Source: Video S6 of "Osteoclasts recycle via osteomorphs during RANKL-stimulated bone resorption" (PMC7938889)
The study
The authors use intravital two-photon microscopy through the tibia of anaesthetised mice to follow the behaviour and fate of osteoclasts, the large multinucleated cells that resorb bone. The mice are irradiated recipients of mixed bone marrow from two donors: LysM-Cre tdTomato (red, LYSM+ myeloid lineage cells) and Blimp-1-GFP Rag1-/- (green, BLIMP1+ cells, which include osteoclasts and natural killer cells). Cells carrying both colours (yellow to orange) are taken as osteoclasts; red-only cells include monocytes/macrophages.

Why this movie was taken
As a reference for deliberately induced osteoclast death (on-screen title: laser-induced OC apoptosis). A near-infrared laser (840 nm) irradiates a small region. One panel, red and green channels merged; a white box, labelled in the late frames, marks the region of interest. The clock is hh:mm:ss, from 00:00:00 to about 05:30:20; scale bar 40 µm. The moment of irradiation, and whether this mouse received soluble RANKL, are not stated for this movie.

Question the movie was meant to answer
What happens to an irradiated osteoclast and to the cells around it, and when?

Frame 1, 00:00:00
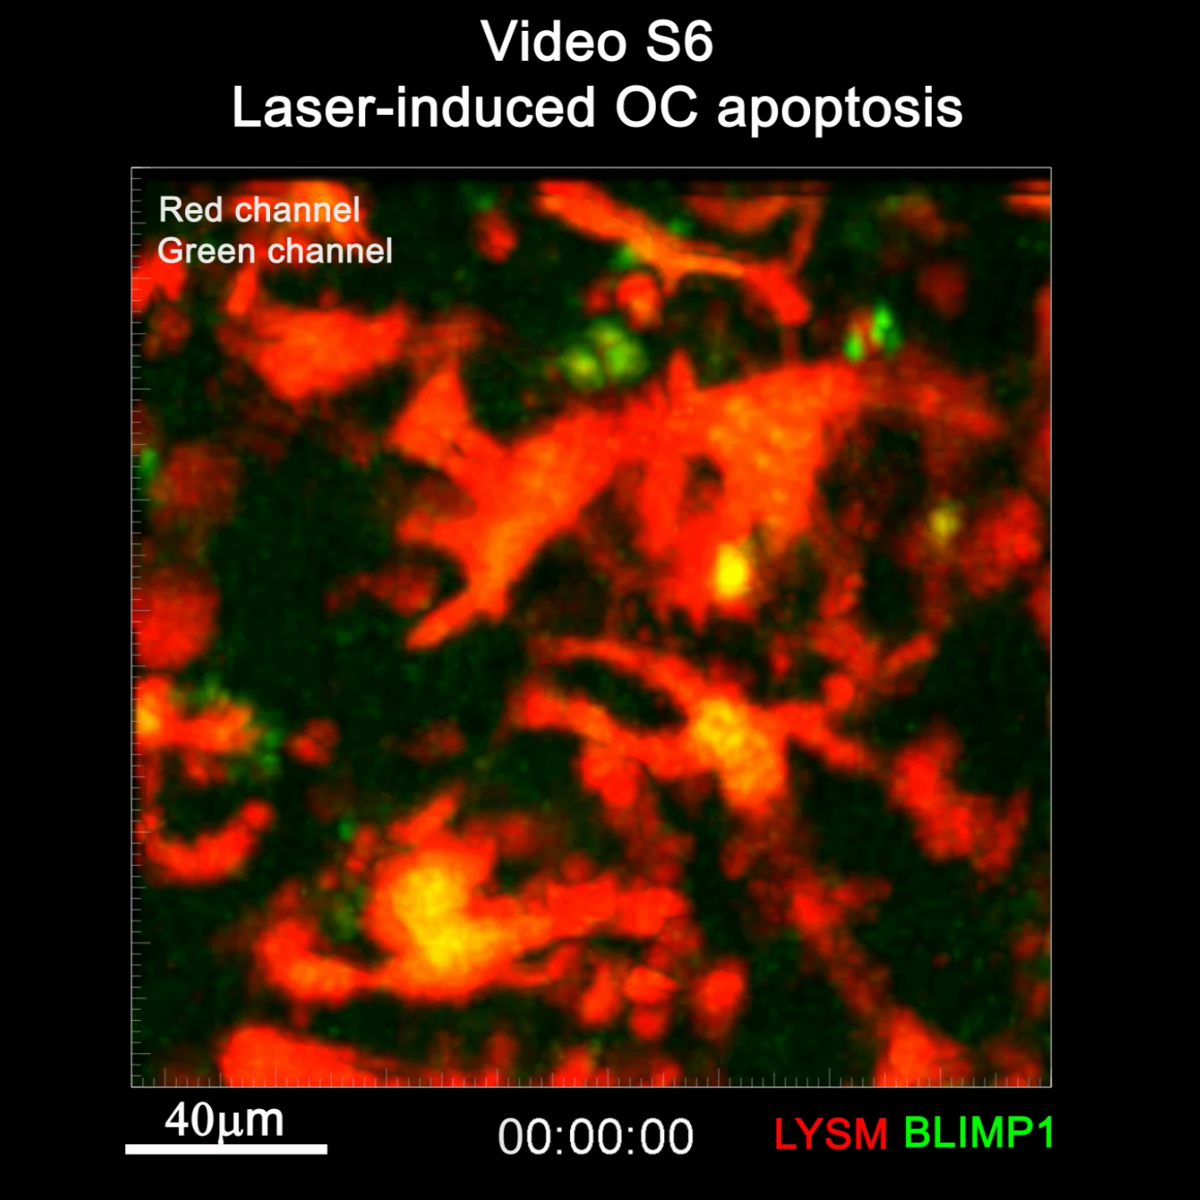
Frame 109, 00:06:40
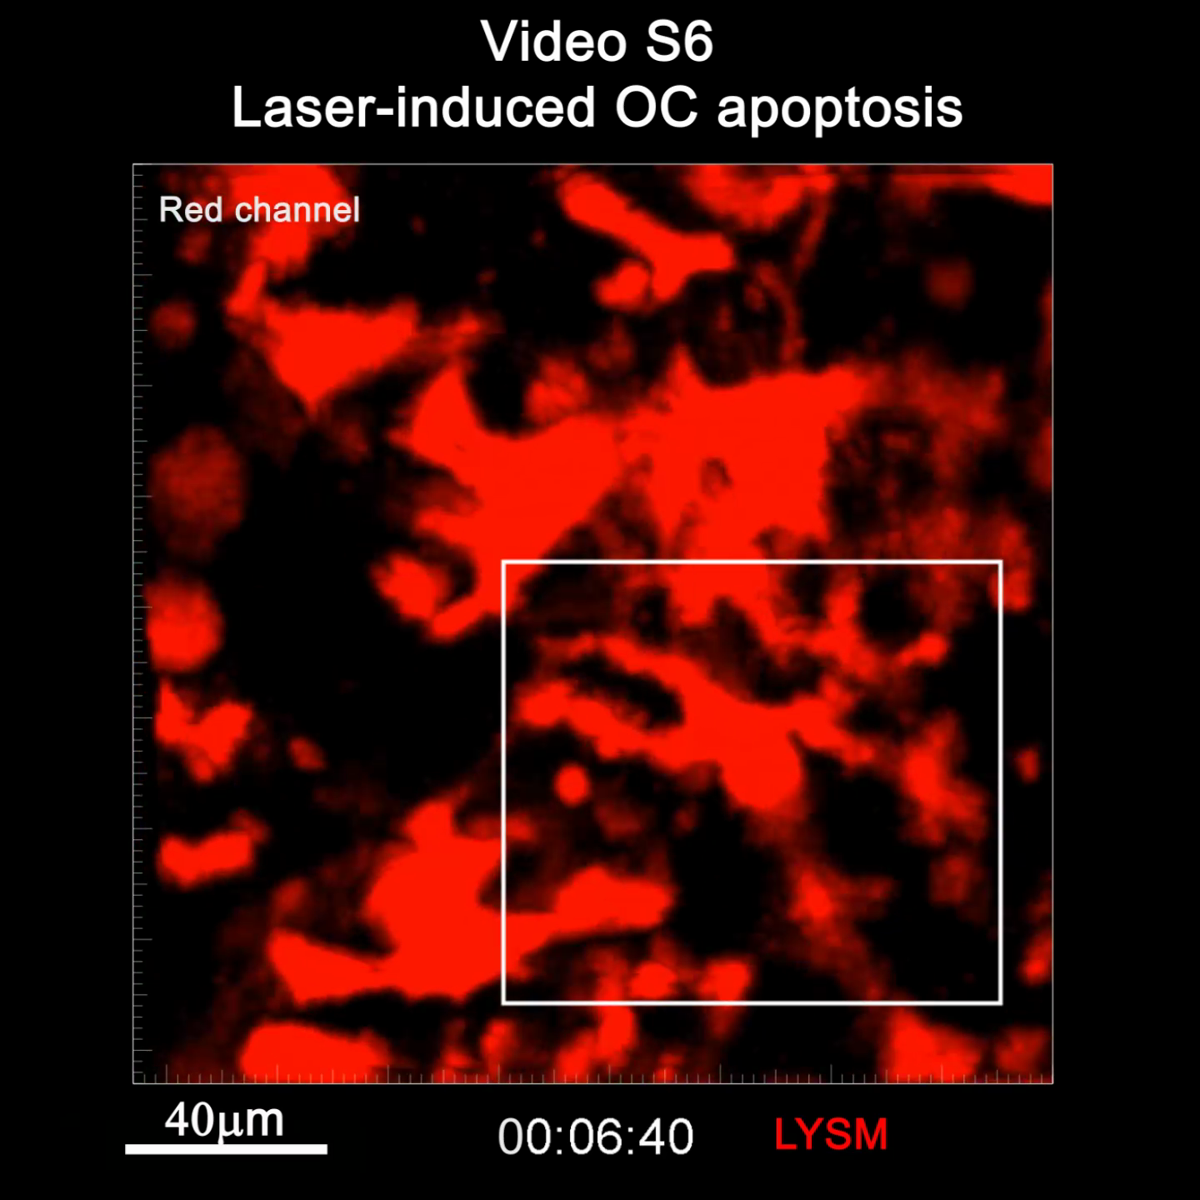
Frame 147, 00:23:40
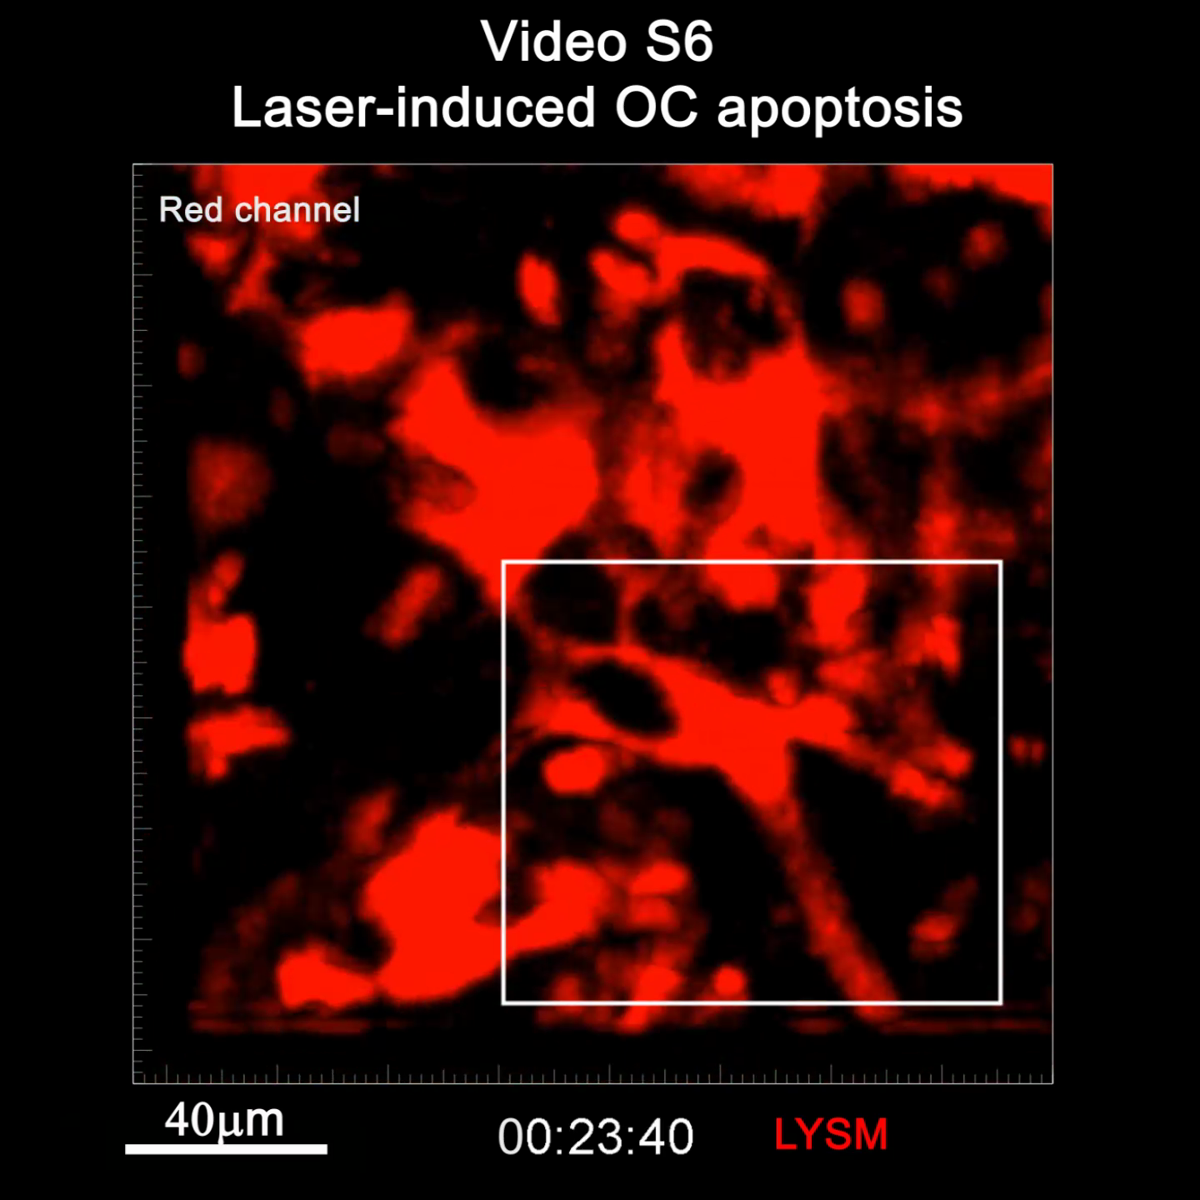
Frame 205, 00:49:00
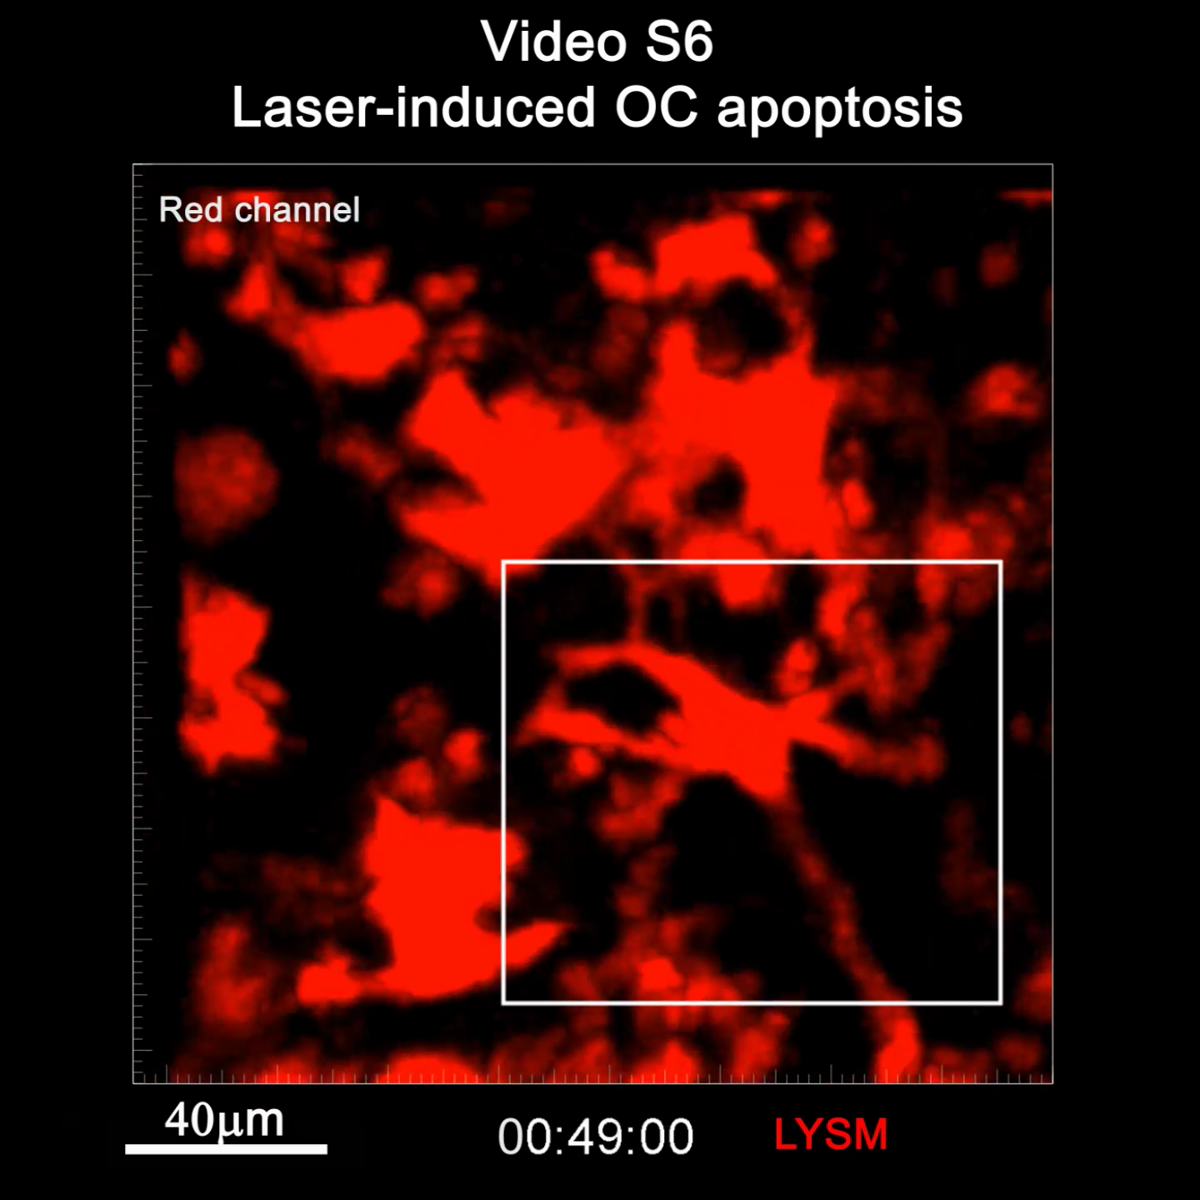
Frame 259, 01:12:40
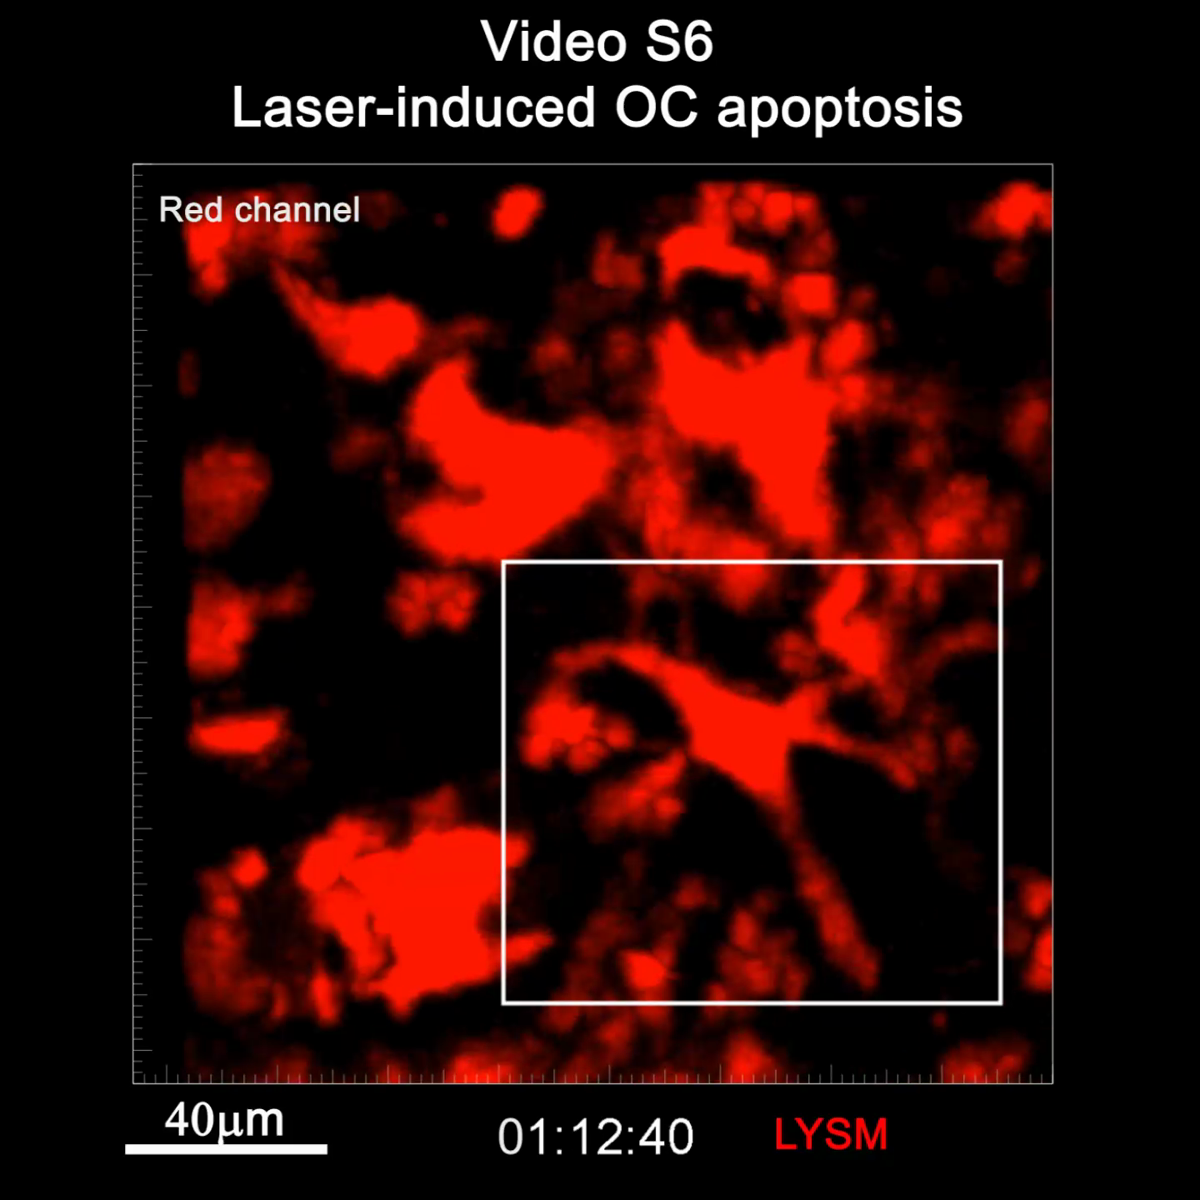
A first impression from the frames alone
A small, bright double-positive body is present at nearly the same place at both ends of the movie. Seen: a compact strongly GFP- and tdTomato-positive spot lies at the lower margin of the central osteoclast at 0:00. A similar one lies about 12 µm away, under the upper right osteoclast, at 5:30. A small bright LYSM body appears near this position in most intermediate sheets while many neighbouring LYSM+ cells come and go. Inference: it may be one sedentary small osteoclast-lineage cell, a fission daughter (the kind of cell the authors seek), a precursor waiting to fuse, or GFP-rich material. It neither fuses nor dies visibly. Identity is uncertain because GFP is absent between the endpoints.

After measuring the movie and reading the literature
A bright stay-put body beside a retracting osteoclast
One cell-sized spot glowing in both colours appears to stay at the edge of one bone-eating cell for over five hours without visibly merging or dying, and a similar spot sits in one other movie, but the data cannot say whether it is a young osteoclast, a scavenger cell or leftover material.

What cannot be tested comes first. Green is shown only in two frozen stills, the red is saturated, and there is no depth, nucleus or spectrum. So persistence can be examined but identity cannot.

The observation holds for one body in one movie. In both stills a GFP-bright, red-positive body about 9 µm wide lies below the upper right osteoclast, about 13 µm apart. It is brighter in GFP than that osteoclast and redder than green-only objects of the last still, so it is not mere bleed-through.

For the first 75 min it lies inside a saturated lobe of the osteoclast. As the lobe retracts, a small bright red body is left standing. From frame 273 a red peak lies close to its smoothed path in 280 of 289 frames; the same path moved to 400 other places did no better than 39%. The path was drawn from the body, so the comparison flatters it. Two tracks split briefly near 315 min as other cells pass over. The body creeps left at about 3 µm/h, a little more than the osteoclast's own shift, and lies at the GFP body's place at the end. Fig. 3G adds a sliver of yellow-green at 3:53 about where the track predicts. One sedentary body is well supported; the first 75 min are inferred.

It was GFP-bright and distinct at 0:00, so its brightness did not arise here, and it is not debris of the irradiated cell. No fusion or death is seen. A double-labelled osteoclast-lineage cell is my leading reading, but a resident macrophage full of autofluorescent or swallowed material is almost as likely, and an osteoclast remnant is possible. Staying put is not special by itself.

Of five other movies opened, one could be tested. In Video S7, with a different GFP reporter and sRANKL, a sphere in a notch of a huge osteoclast is present at 0:00 and a similar one about 6 µm away at 3:42. A round red body is visible by eye in roughly 28 of 40 sampled frames, but is lost when the notch fills at frames 424-484, and my automatic detector could not discriminate. Continuity there is weaker. A similar look with two reporters also suits autofluorescence.

The authors show both bodies without comment. Their osteomorphs are motile and fusion-competent. Jansen's culture study has small cells beside dividing osteoclasts. What is new is one tracked sedentary body and one look-alike; my four searches found no report.

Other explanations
(a) Resident macrophage with autofluorescent or swallowed fluorescent material, about 0.3. For: compact, very bright in both channels, hardly moves, similar with two different GFP reporters. Against: nothing direct; untested. (b) GFP-rich compartment or remnant left by the retracting osteoclast, including an older fission product, about 0.2. For: begins inside its red outline; faint strands at about 129-143 min. Against: already nearly 3 times as GFP-bright as that osteoclast at 0:00, so a separate compartment before this movie began; that does not exclude separation from the osteoclast during it. (c) Unrelated cells at the two ends, about 0.1. Against: 280 of 289 frames and Fig. 3G. (d) Green NK cell projected over red: possible at 0:00 alone; its own red peak at 5:30 speaks against it, below 0.05. (e) Fragment of the irradiated cell: not its origin, since the spot is GFP-bright at 0:00, away from that cell, and the fragmentation comes after 02:10.

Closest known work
Nearest opened: PMC7938889 (passages, Figs 1-4), small double-labelled osteomorphs, described as motile and fusion-competent. Same: double label, small, at osteoclasts. Different: this one creeps at about 3 µm/h and does not visibly fuse. PMC3349023, Osteoclast Fusion and Fission (opened, passages): small mononuclear cells lie beside osteoclasts at fusion and fission sites in culture. Same: small companion at an osteoclast edge. Different: in vitro, no two-colour label, no hours-long stay in the passages read. Left as new: one tracked sedentary body in a living mouse and one look-alike. PMC9619110 (opening in search only, not opened): autofluorescence marks phagocytic resident macrophages in skin; supports rival (a). PMC6443987 (search opening only): intravital imaging of migrating osteoclast precursors.

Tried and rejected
An automatic round-body detector for S7 fired in 160 of 160 frames and jumped to other features, including frames where the body cannot be seen, so it has no discriminating value and is not used. Staying put as a distinguishing mark: a lenient tracker carried 13 of 48, 13 of 50 and 16 of 33 red spots to the end, many of them osteoclasts or large round bodies. Colour shift towards green: the body goes 1.25 to 0.90, the second spot 1.17 to 0.87, the S7 body 1.00 to 0.78; saturation, overlying red, bleaching or display scaling can explain it. Tracking before 75 min: tracker stuck at its search edge in saturated red. GFP in red-only frames: only a dim copy of the red. A bridge to the osteoclast: faint strands, unresolved in projection.

